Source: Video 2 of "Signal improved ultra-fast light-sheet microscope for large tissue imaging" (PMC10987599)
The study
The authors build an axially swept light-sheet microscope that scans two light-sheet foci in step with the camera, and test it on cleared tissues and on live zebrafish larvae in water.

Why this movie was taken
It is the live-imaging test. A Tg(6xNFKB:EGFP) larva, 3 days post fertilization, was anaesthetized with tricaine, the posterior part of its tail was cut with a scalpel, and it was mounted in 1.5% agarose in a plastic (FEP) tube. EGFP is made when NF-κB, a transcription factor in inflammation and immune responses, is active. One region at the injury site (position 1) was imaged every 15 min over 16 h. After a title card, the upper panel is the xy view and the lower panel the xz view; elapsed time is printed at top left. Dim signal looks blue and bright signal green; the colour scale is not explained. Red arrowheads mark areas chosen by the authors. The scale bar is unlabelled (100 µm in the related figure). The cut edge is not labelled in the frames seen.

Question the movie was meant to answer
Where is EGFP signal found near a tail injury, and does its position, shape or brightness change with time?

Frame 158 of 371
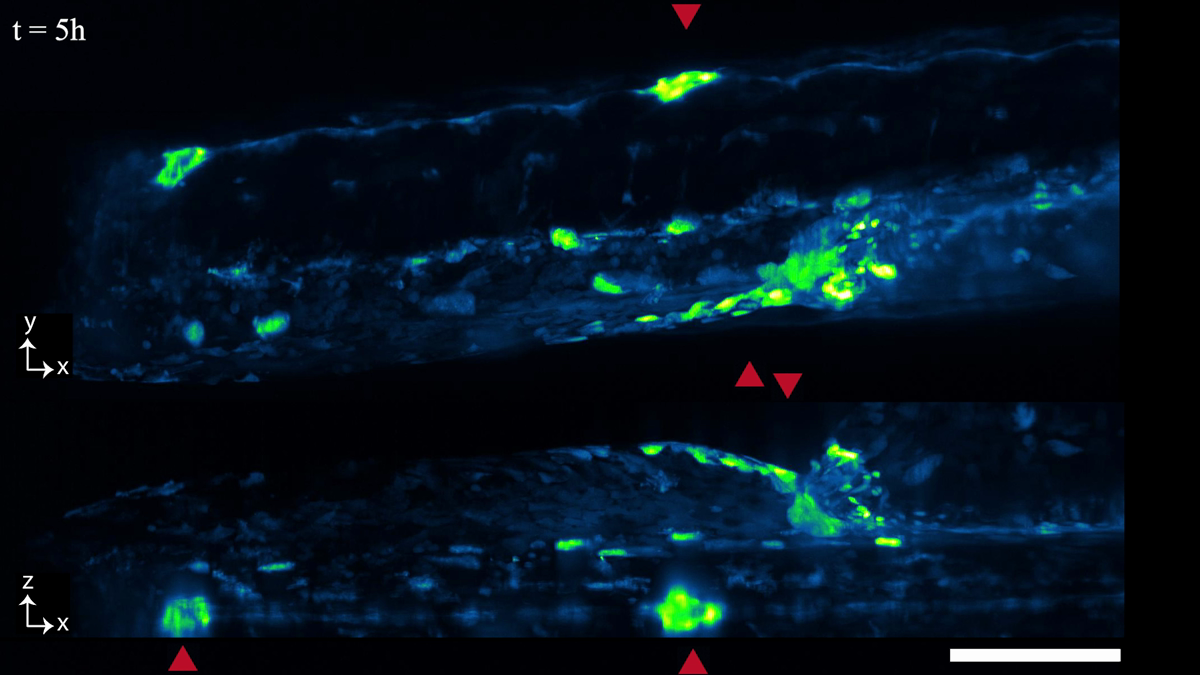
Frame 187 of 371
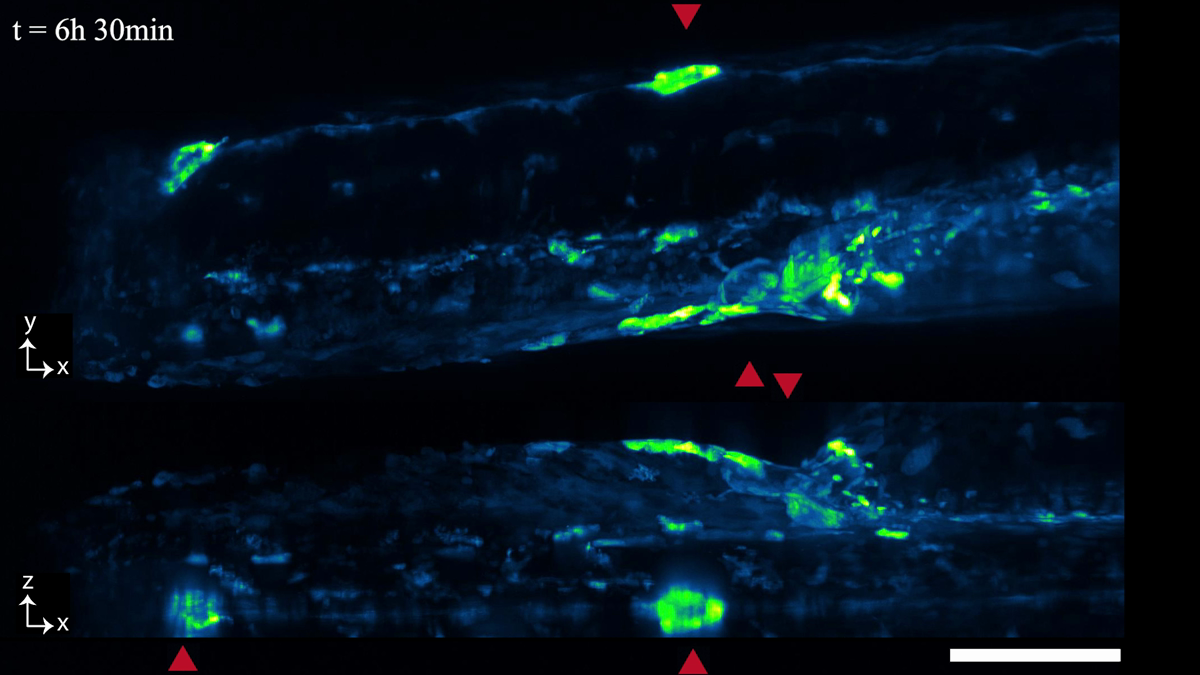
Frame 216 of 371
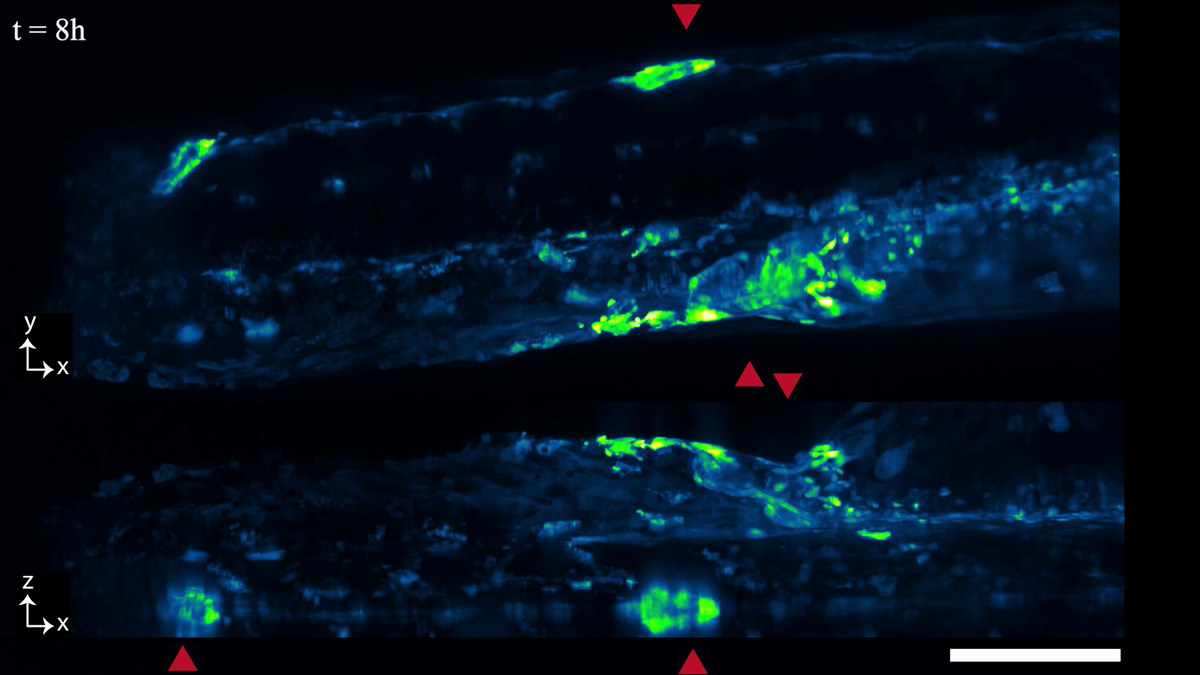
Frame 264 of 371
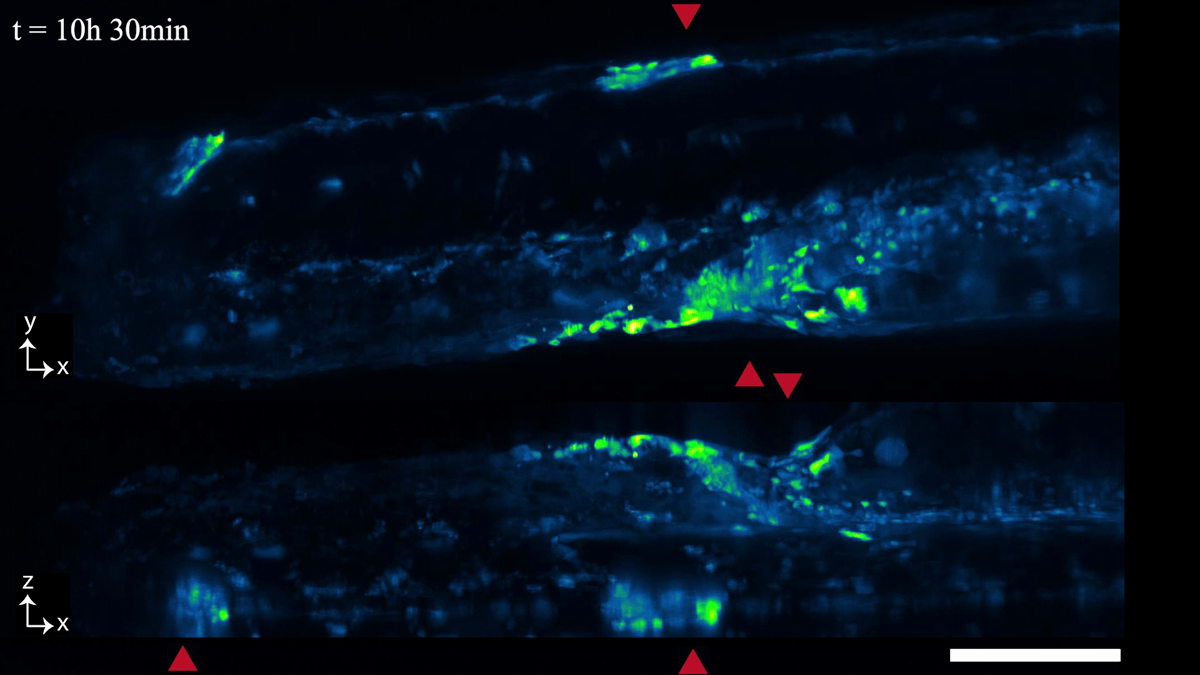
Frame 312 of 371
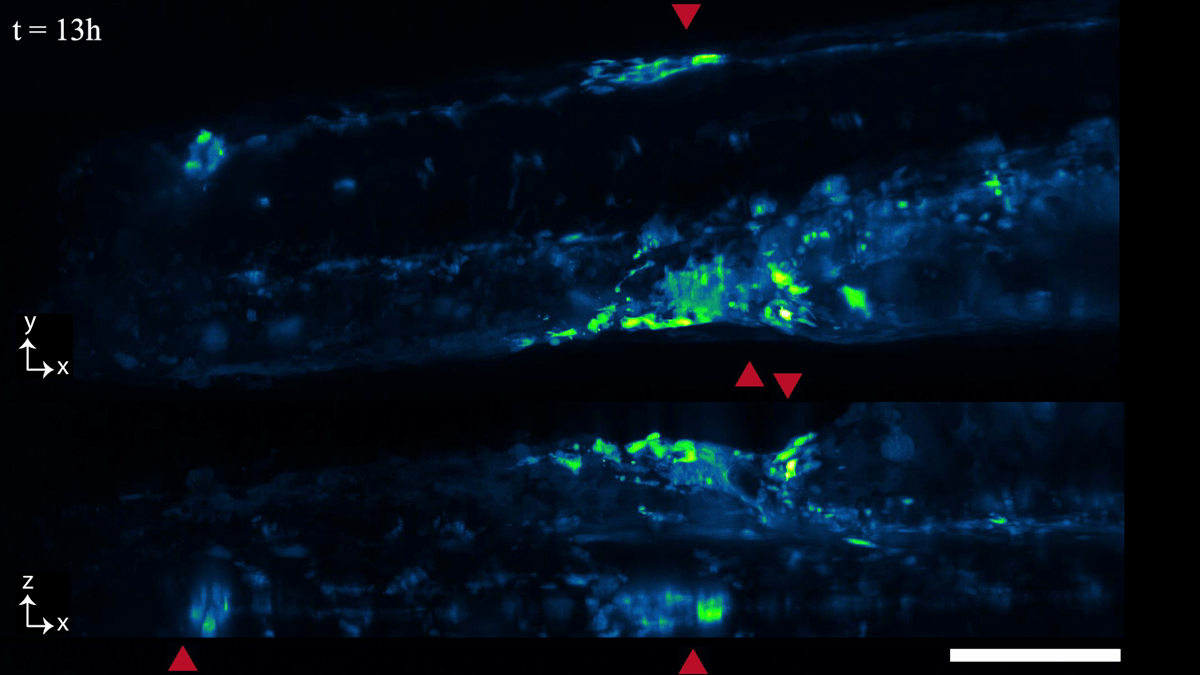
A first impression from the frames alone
One neuromast-like cluster splits into a compact, persistently bright headward lobe and a dim, fraying cutward part. Seen: the cluster is compact at 5 h. By 6 h 30 min xz shows an extra headward lobe. By 8-10 h that lobe is the brightest part while the rest stretches cutward, dims and opens gaps, and at 16 h the small lobe is among the brightest signals left. Known: neuromasts contain hair cells, support cells and mantle cells, and interneuromast cells can form new organs. Inference: cells may be sorting, with one group keeping NF-κB reporter output while another spreads toward the injury. Uniform bleaching would not create this polarity, although display saturation early on could hide a difference that was already there.

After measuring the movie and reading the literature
Tail sense-organ cluster stretches, then springs back
In one tail-cut zebrafish larva, one neuromast-like cluster was drawn out while the tissue around it slid tailward past its bright front end, and it shortened abruptly when the tissue sprang back, so the apparent split need not mean that its cells sorted themselves.

The tests that would settle this, raw intensity, cell markers, a second injured larva and an uncut larva at the same magnification, cannot be run here. What follows concerns one cluster in one larva. It resembles a neuromast, a skin sense organ; the authors use that word for clusters in the uncut larva, but no marker identifies this one.

The described change is there. A compact cluster becomes a small bright headward lobe and a longer, dimmer part that opens into separate cells. Three things alter its meaning. The gap is already present at 3 h 45 min. The headward end was brightest at 1 h, lost that lead near 4 h and regained it from 5 h, and Movie 3, another depth of the same larva, agrees. And the stretch reverses: between 13 h 45 min and 14 h 30 min length falls from 117 to 68 pixels.

That reversal is the best clue. From 6 to 11 h nearby tissue slides cutward by 23-37 pixels while the lobe moves 5. At 14 h tissue jumps headward by 29-40 pixels, the cutward end jumps 38, the lobe moves 4, and the cluster shortens. Strain between a held end and sliding tissue fits best. What holds the end and what moves the tissue are untested.

Several results speak against strain as the whole story. Outside the jump the step-by-step correlation is weak. The cluster still lengthened at 11-13.75 h as tissue crept back. Cells stayed behind after recoil. The same test on the cut-edge cluster failed: it also held its place at the jump, but its length did not change. Stretch and recoil therefore occur in 1 of 2 clusters tested.

The brightness claim is also narrower than it looks. From 3.5 h the lobe changes by -2 to -19% and the rest by -54 to -58%, but from 1 h the losses are similar, -34 to -45% and -20 to -39%, with early saturation. The rest stays dim after recoil, so stretching does not account for its dimming. Neither other cluster in this larva keeps a lobe to the end. In the uncut larva 0 of 3 measurable clusters split, yet 3 of 3 are somewhat brighter headward at the end, so a mild bias may not need injury.

The paper marks this cluster in Fig 4b and Supplementary Fig 27 as migration or changed morphology without measuring it; Supplementary Fig 28 does not follow tail clusters. Lateral-line cells moving toward an amputation are known. Cell sorting with selective NF-kB output is not supported by these data, though not excluded.

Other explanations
Cell sorting or wound-directed migration. FOR: cutward end moves more than tissue (-46 v -23 to -37 px, 6-11 h), lengthening goes on at 11-13.75 h, elongated cells stay behind at 14-16 h. AGAINST: 49 of 117 px of length lost within 45 min at the recoil; no lineage or identity data. About 20%.
Headward crawl of the lobe. FOR: it shifts headward relative to landmarks on both sides, and the cut-edge cluster also moves headward against tissue at 5-12 h. AGAINST: it would have to match tissue drift and ignore a +29 to +40 px jump. About 15%.
Polarity unrelated to injury. FOR: headward end brightest at 1 h; 3 of 3 segmented uncut clusters headward-brighter at the end. AGAINST: the uncut bias is mild and at low resolution. About 35% for the brightness part.
Bleaching or general signal loss. Real (panel mean 21 to 13; cut-edge p99 230 to 60). Uniform loss does not explain divergence after 5 h, but from 1 h both parts lose similar sums. Contributes.
Saturation. 213 near-white pixels at 1 h, none by 6 h; hides early contrast, cannot explain the dip at 4 h.
Defocus: xz face-on view and resolved cells argue against; under 10%.
Cell death or shedding in the dim part: compatible, untested; about 30% as contributor.

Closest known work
PMC9285731 (passages opened), nearest: 3 dpf tail-fin amputation with light-sheet imaging; lateral-line cells with protrusions move toward the injury and clusters polarize; photoconverted cells stayed in the remaining distal neuromast in most larvae, 2 of 31 being exceptions. Same: stage, cut, lateral line. Differs: interneuromast cells mainly, days not hours, no NF-kB reporter. What is left as new: hour-scale stretch and recoil of one reporter-positive cluster against drifting tissue, n=1, probably not a biological novelty.
PMC4823859 (passages opened): neuromast electroablation; interneuromast cells fill the gap. Differs: whole organ removed, no NF-kB.
PMC10377570 (passages opened): Tg(6xNF-kB:EGFP) in casper; no match for neuromast or lateral line.
PMC12190914, PMC7820375: search openings only; Tnfrsf signalling in the neuromast niche, macrophages entering injured neuromasts.
None of the searches returned a polar split of NF-kB-reporter signal in a neuromast; only openly licensed papers were searched.

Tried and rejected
Peak-finding of the lobe picked background at many times; replaced by edge tracking, only saturation and cut-edge brightness kept. Movie 3 values in a check used a misaligned window and are replaced by a check. The earlier 'lobe flat, rest -63%' from a check used one lobe width and start; replaced by the range in a check. 'About 6 uncut clusters stay compact' was by eye; a check separates only 3, and found a headward bias I had not reported. The left surface landmark set had a step with correlation 0.35; deep sets are preferred. In a check the cut-edge cluster's early length (88 px at 1 h) includes two bodies that merge, so only times after 3 h are used. A skipped interval or sample movement at 14 h cannot be excluded.

